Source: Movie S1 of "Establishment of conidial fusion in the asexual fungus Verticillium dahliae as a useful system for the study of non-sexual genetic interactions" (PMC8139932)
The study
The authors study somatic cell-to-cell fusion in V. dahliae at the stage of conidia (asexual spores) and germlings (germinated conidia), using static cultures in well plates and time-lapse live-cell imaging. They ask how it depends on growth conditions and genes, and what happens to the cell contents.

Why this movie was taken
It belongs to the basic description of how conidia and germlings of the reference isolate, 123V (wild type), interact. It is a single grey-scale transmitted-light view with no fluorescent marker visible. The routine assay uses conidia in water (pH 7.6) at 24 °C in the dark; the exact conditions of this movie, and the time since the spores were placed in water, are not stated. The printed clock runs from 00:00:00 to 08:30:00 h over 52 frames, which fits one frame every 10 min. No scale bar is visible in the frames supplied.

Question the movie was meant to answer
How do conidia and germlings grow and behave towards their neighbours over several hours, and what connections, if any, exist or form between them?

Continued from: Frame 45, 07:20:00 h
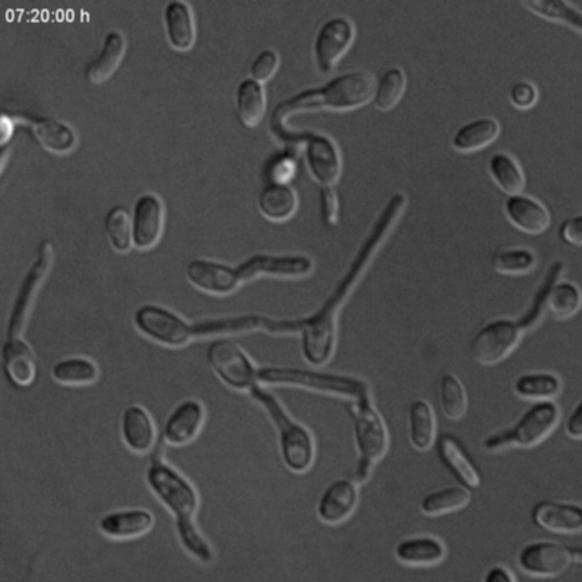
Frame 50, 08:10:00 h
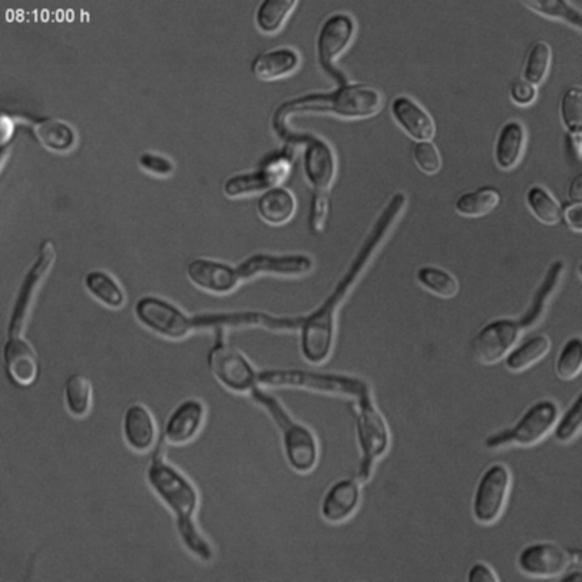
The lull breaks with two partner-directed outgrowths, while free tips, including the central and right-hand ones, stay paused. The teardrop conidium's narrow end lengthens across the last small gap and reaches the upper germling of the bent pair between 07:30 and 07:40. This corrects my reading that it was not germinating. The link then lengthens into a thin, curved tube, and from 07:50 the upper germling's body turns away from it. Meanwhile the chain's upper germling becomes joined, at its previously bare pole, to the flank of the left-hand germling's long tube. A faint link spans the narrow gap at about 07:50, is a distinct short tube by 08:00, and by 08:10 has pushed the long tube aside. That contact ties the chain to the left-hand and central germlings.

Growth straight across such small gaps, from cells long held close together, favours conidial anastomosis tubes, probably guided by diffusible signals. In the second bridge, the long tube could have contributed. The cells in both pairs end farther apart, as in the chain and at the small conidium earlier, so lengthening after contact seems usual here. Open walls and cytoplasmic exchange remain undemonstrated.

The small cell and oval above the bent pair left, so they were not anchored there.

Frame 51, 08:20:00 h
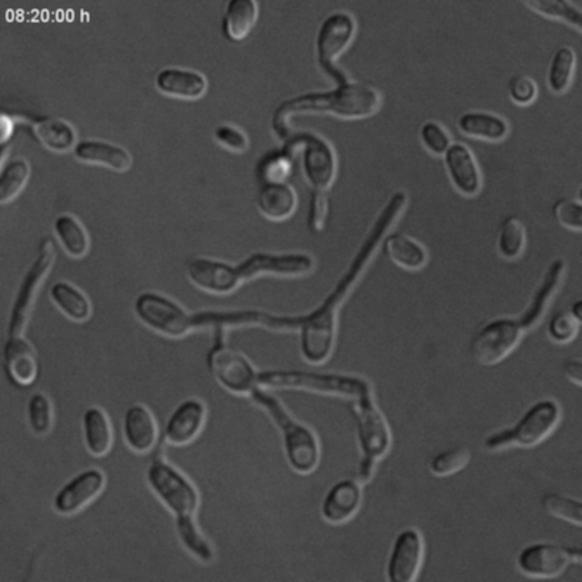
The two new bridges survive their first test as attachments, while tip growth is again at a standstill. The teardrop conidium's curved tube still ends on the upper germling of the bent pair, and the short tube from the chain's upper germling still meets the long tube's flank. Almost every loose spore has meanwhile moved, including those touching the two right-hand germlings. The new links are therefore probably adhesive, with wall opening still unproven.

The central germling's tip has not advanced. A conidium now lies against the side of its tube, without an outgrowth from either cell, so for now this looks like another chance contact.

In the right-hand germling, the pale compartments separated by dark lines have rearranged, probably by vacuoles moving or merging, although tilt or focus could contribute. A paused tip thus need not mean inactive cytoplasm. Beside the bent pair, the rod-shaped spore leaves but the bright small cell and its end-on neighbour stay, supporting their anchorage.

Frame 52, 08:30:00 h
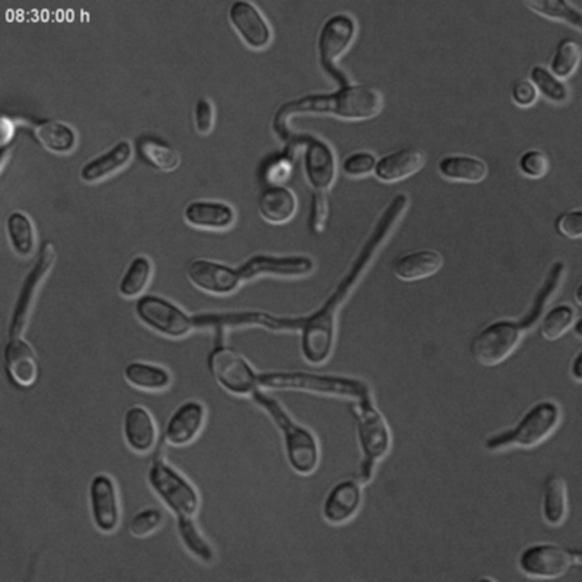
The germlings end the recording paused but linked, with both late bridges intact: the teardrop conidium's tube still meets the bent pair, and the chain's short outgrowth still joins the left-hand germling's long tube. The chain, left-hand and central germlings thus form a six-cell cluster, which could become one shared cytoplasm only if the walls at its junctions open. The lower-left bridge also persists.

The conidium against the central germling's tube has pulled away without an outgrowth, so that contact was indeed chance. Other loose spores are reshuffled too; one now lies at the left-hand germling's free pole, without a visible tube. The central tip has not advanced.

Small pale spots rearrange in the chain's right-hand member and the lower-left germling, probably vacuoles moving, though focus may contribute. Nothing visibly crosses a junction. The movie therefore supports selective, tube-mediated attachment over short gaps, but proving fusion would need a cytoplasmic, nuclear or membrane marker.

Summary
Germinating conidia of *V. dahliae* extend tubes by polarised growth, some exploring and others bridging to neighbours. At 00:00 a bent pair, a three-cell chain and other contacts already existed. Free tubes grew in separate bursts of about 70–90 minutes: the right-hand one until 01:30, the left-edge one from about 02:10 to 03:20, and the central one from 04:00 to about 05:30, when it had more than doubled. Each then paused, possibly because reserves were limiting.

Short bridges appeared at the lower left by 01:00, between the bent pair and a small round conidium from about 04:20, inside the chain at about 05:30–05:40, from the teardrop conidium to the bent pair by 07:40, and from the chain's upper germling to the left-hand germling's long tube at about 07:50, giving a six-cell connected cluster. All lasted to 08:30. The hanging germling swung aside about 02:00 while its tip held, and its junction probably also gained a short piece of tube. Loose conidia drifted past throughout, and most contacts without tubes broke up. Vacuole-like compartments kept rearranging even in paused cells.

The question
The movie answers the question partly. It clearly shows uneven, episodic growth, and lasting connections through short tubes that meet conidia, germlings or the side of a tube. Bridges formed between cells already touching or nearly so: compare 00:50 with 01:10 at the lower left, 04:00 with 04:40 beside the bent pair, 05:20 with 06:00 in the chain, and 07:30 with 08:10 for the last two. Growth across small gaps suggests attraction, but spores near paused tips usually drew no response, and the facing central tips never met, so homing over a distance is not shown. Adhesion is well supported. Wall opening, membrane fusion and exchange of contents are not shown, because no marker is present and nothing visibly crosses a junction. In a companion movie of the same study, cytoplasmic GFP passes along a tube into an unlabelled partner, so such links can open in this species.

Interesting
First, bridges repeatedly lengthened after the cells were in contact and pushed the partners apart, and the waits were long: the small conidium lay against the bent pair for about four hours, and the teardrop cell sat beside it for more than six. Staying close, by sticking to a surface or partner, may give time for a signal to build up. Starvation, known to promote such fusion in *V. dahliae* (PMC8385987), may also make cells competent. Time many bridges in fresh and conditioned medium, and pulse-label the wall to see which partner adds it.

Second, the central germling grew strongly while other free tips paused, with another germling's tube already meeting its flank. It might receive material from that partner. I hold this weakly, since the neighbour did not visibly empty and the right-hand germling grew in a similar burst with no tube reaching it. Photobleach or photoactivate a cytoplasmic marker across the contact, and compare linked with unlinked cells and fusion mutants.

Third, compartments differ after late bridging: between 06:40 and 08:30 the teardrop cell gained a larger pale area, the bent pair's upper body became smoother, and the chain's long tube acquired a row of pale spots. Fusion could trigger vacuole remodelling, but focus, germination or ageing could explain this. Confidence is low. Image vacuole and cytoplasm markers together in z-stacks, with unlinked germlings as controls.

